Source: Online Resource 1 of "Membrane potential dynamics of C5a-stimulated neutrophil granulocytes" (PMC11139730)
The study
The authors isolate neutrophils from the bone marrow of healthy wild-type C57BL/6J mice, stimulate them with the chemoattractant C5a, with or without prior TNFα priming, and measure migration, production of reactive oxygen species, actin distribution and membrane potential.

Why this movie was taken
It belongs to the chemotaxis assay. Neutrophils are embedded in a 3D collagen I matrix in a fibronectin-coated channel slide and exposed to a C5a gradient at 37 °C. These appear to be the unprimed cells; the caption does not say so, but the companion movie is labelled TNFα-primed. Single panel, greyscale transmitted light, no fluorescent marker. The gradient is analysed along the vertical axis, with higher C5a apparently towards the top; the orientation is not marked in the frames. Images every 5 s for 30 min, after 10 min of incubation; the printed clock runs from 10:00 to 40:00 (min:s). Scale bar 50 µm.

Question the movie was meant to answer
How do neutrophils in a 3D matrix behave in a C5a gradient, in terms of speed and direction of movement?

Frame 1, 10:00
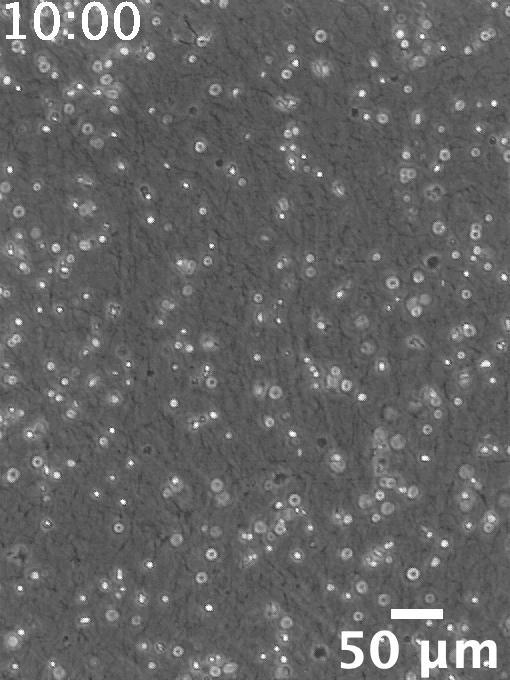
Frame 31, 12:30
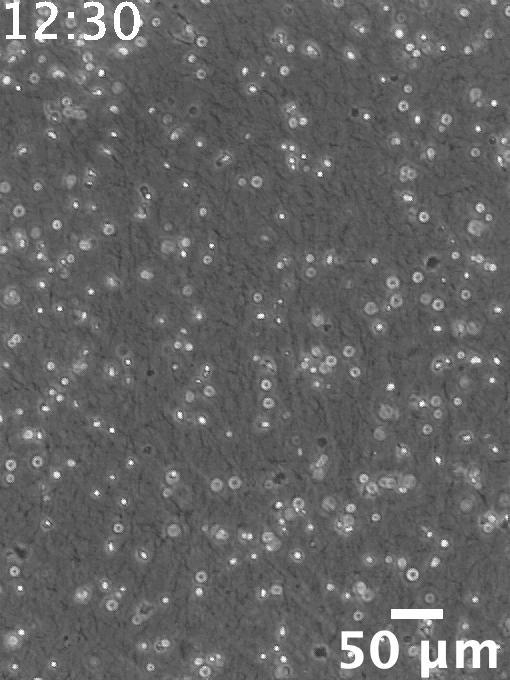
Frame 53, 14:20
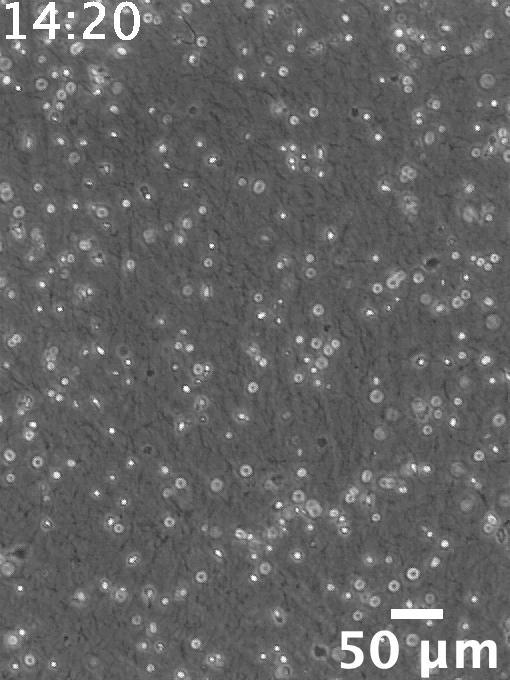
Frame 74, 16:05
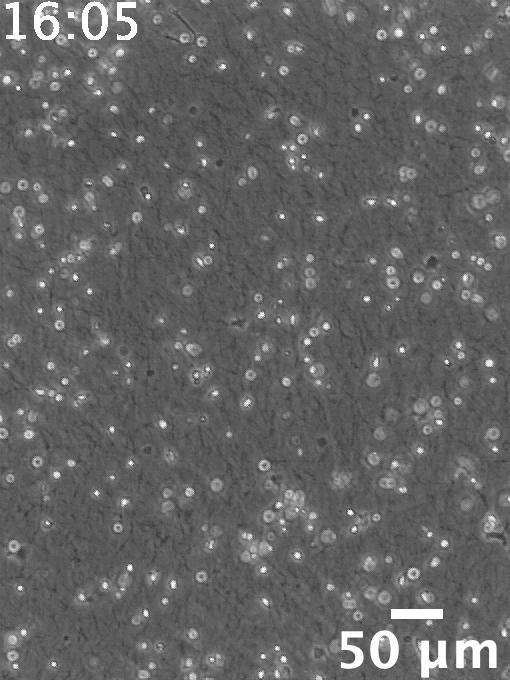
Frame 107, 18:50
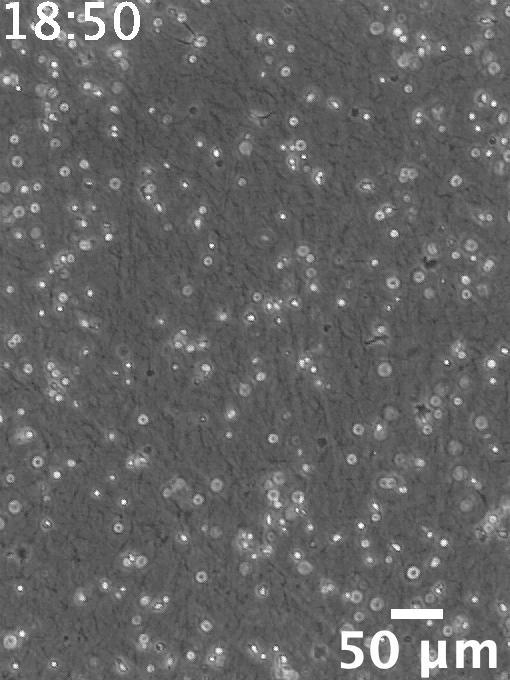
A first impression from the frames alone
A neutrophil parked for about 12 min appears to switch on late and then climb for minutes. In the contact-sheet close-ups, a ring-like cell keeps nearly the same place beside the crowded group from 10:00 to about 22:50. The site then empties, and a matching cell climbs slowly and diagonally up the presumed gradient, more slowly than many of the climbers in the notes, until at least 31-33 min. The notes treat stationary bodies as a fixed class (unresponsive, trapped, damaged or debris). If this is one cell, at least some parked cells are viable and recruitable. Late priming, escape from a pore, or C5a at last becoming readable at that depth could each explain the start; that is inference. The link was made across sheets 15-55 s apart, so identity is probable, not proven.

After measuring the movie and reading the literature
"Parked" cell was several cells in turn
The white blood cell that seemed to sit still for 12 minutes and then wake up was not one cell: the first left within about five minutes, others moved into the same spot, and one of those newcomers probably paused there before climbing away.

What could not be settled comes first. Which newcomer became the climber is unresolved: by eye ring B, by a backward ring-filter chain disc D. Continuity of the resident under a bright cell crossing at frames 101-124 is inferred. Viability, depth and cause were not testable in one unstained plane, and clustering of starts was not tested.

The claim was that one neutrophil sat beside a crowded group from 10:00 to about 22:50, then switched on and climbed. At this one site (1 of 1) the 5-s frames show at least three cells in the first 75 frames. The ring of frame 1 (A) starts at x 294, y 499, drifts down-right, and a forward chain follows it to (324,517) by frame 66. The blob tracker agrees until frame 50, where it breaks, and by eye A is off to the lower right by frame 60. Ring B travels from (319,469) at frame 28 to the spot by about frame 52. Disc D arrives from the right and overlaps B at about frames 60-75. Stills a minute or more apart therefore show a ring at nearly the same coordinate, but not the same ring.

The departure itself is real. From about frame 150 a ring leaves and covers 86 um net in 8.8 min, 75 um up-gradient, with running bouts of about 11 um/min against a median of 8.5 for moving 3-min windows. Since B and D were both moving before frame 60, the likeliest reading is a pause of about 6-8 min in an already motile cell (inferred).

Do other parked bodies switch on? Tracking gave 14 apparent events here and 16 in the TNFa-primed movie; in 8 and 8 the site stayed occupied, meaning a passer-by took the label. Of 140 dwells present from the start here, I accept one slow departure (track 80), a lower bound. That case counts against saying parked bodies never move, so rare recruitment is neither shown nor excluded.

The paper tracks 20 cells per experiment. Fig 4 shows no late rise in mean speed and no waiting times. Figs 2 and 6 concern other assays. The nearest paper opened is on T-cell stop-and-go motility; related neutrophil C5a papers reported no late starts in the passages read. The finding is an identity error from sparse stills, with an ordinary remainder.

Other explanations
(1) One cell parked from f1 that switches on late (reader). Against: A leaves and B takes the spot. It would need A and D to be exchanged in the f50-58 overlap and A then to become the resident. About 5%, and A would still have left the spot first.
(2) A third cell entered in the f64-83 or f101-124 overlaps and paused briefly. Not excluded, about 20%. Not late activation of a parked cell either.
(3) Late activation elsewhere. Of 140 dwells present from the start in the main movie, 2 passed the vacated-site filter. Track 122 is a label swap by eye; track 80 creeps off slowly and leaves its site empty. So 1 of 140 accepted, a lower bound because tracks break. This single case goes against a strict claim that parked bodies never move; whether it is crawling or drifting is untested.
(4) C5a reaching that depth late, or collective late priming. Not tested: too few clean events and no depth axis. B and D moving near the site before f60 gives it no support.

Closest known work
Nearest opened: PMC5747518, T cells that spontaneously pause and resume (stop-and-go) with Orai1/Ca2+ signals. Same: a motile leukocyte pauses and resumes. Differs: T cells, other confinement, no C5a, calcium measured. Left as new after it: at most one possible multi-minute pause of a mouse neutrophil in a C5a collagen gradient, with identity unproven.
PMC11139730 (source, opened): same movie, means only.
PMC7506047 (opened) and PMC13673283 (opened): murine neutrophils, C5a, collagen; no late start of parked cells in the passages read.
PMC4320071 (opened): human neutrophils in collagen; unstimulated cells do not move, a high proportion migrate with CXCL8 or GM-CSF; no single-cell onset in the passage read.
PMC3137636 (abstract only): cell tracking in 3D gels; not opened.

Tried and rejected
A check returned no output; replaced by a faster detector. The raw park-then-depart count (12 in each movie) was rejected: montages showed mostly passers-by taking the label. Site-loss counts (25 of 142 main, 37 of 178 other) were rejected because many of the inspected sites were faint texture, dark marks or small drifts; not every lost site was inspected, so these do not exclude real departures. The empty-site filter left 6 and 8; at least main 122 is a swap, 103 and 583 ambiguous. No rate or difference between movies is claimed. Ring-filter chains: A, B to f64 and D forward support serial occupancy; the backward chains of the climber (to D) and of A (failed) do not support my first report's preference for B, so that claim is narrowed to 'B or D'. Clustering of starts by time, depth or source distance: not tested.

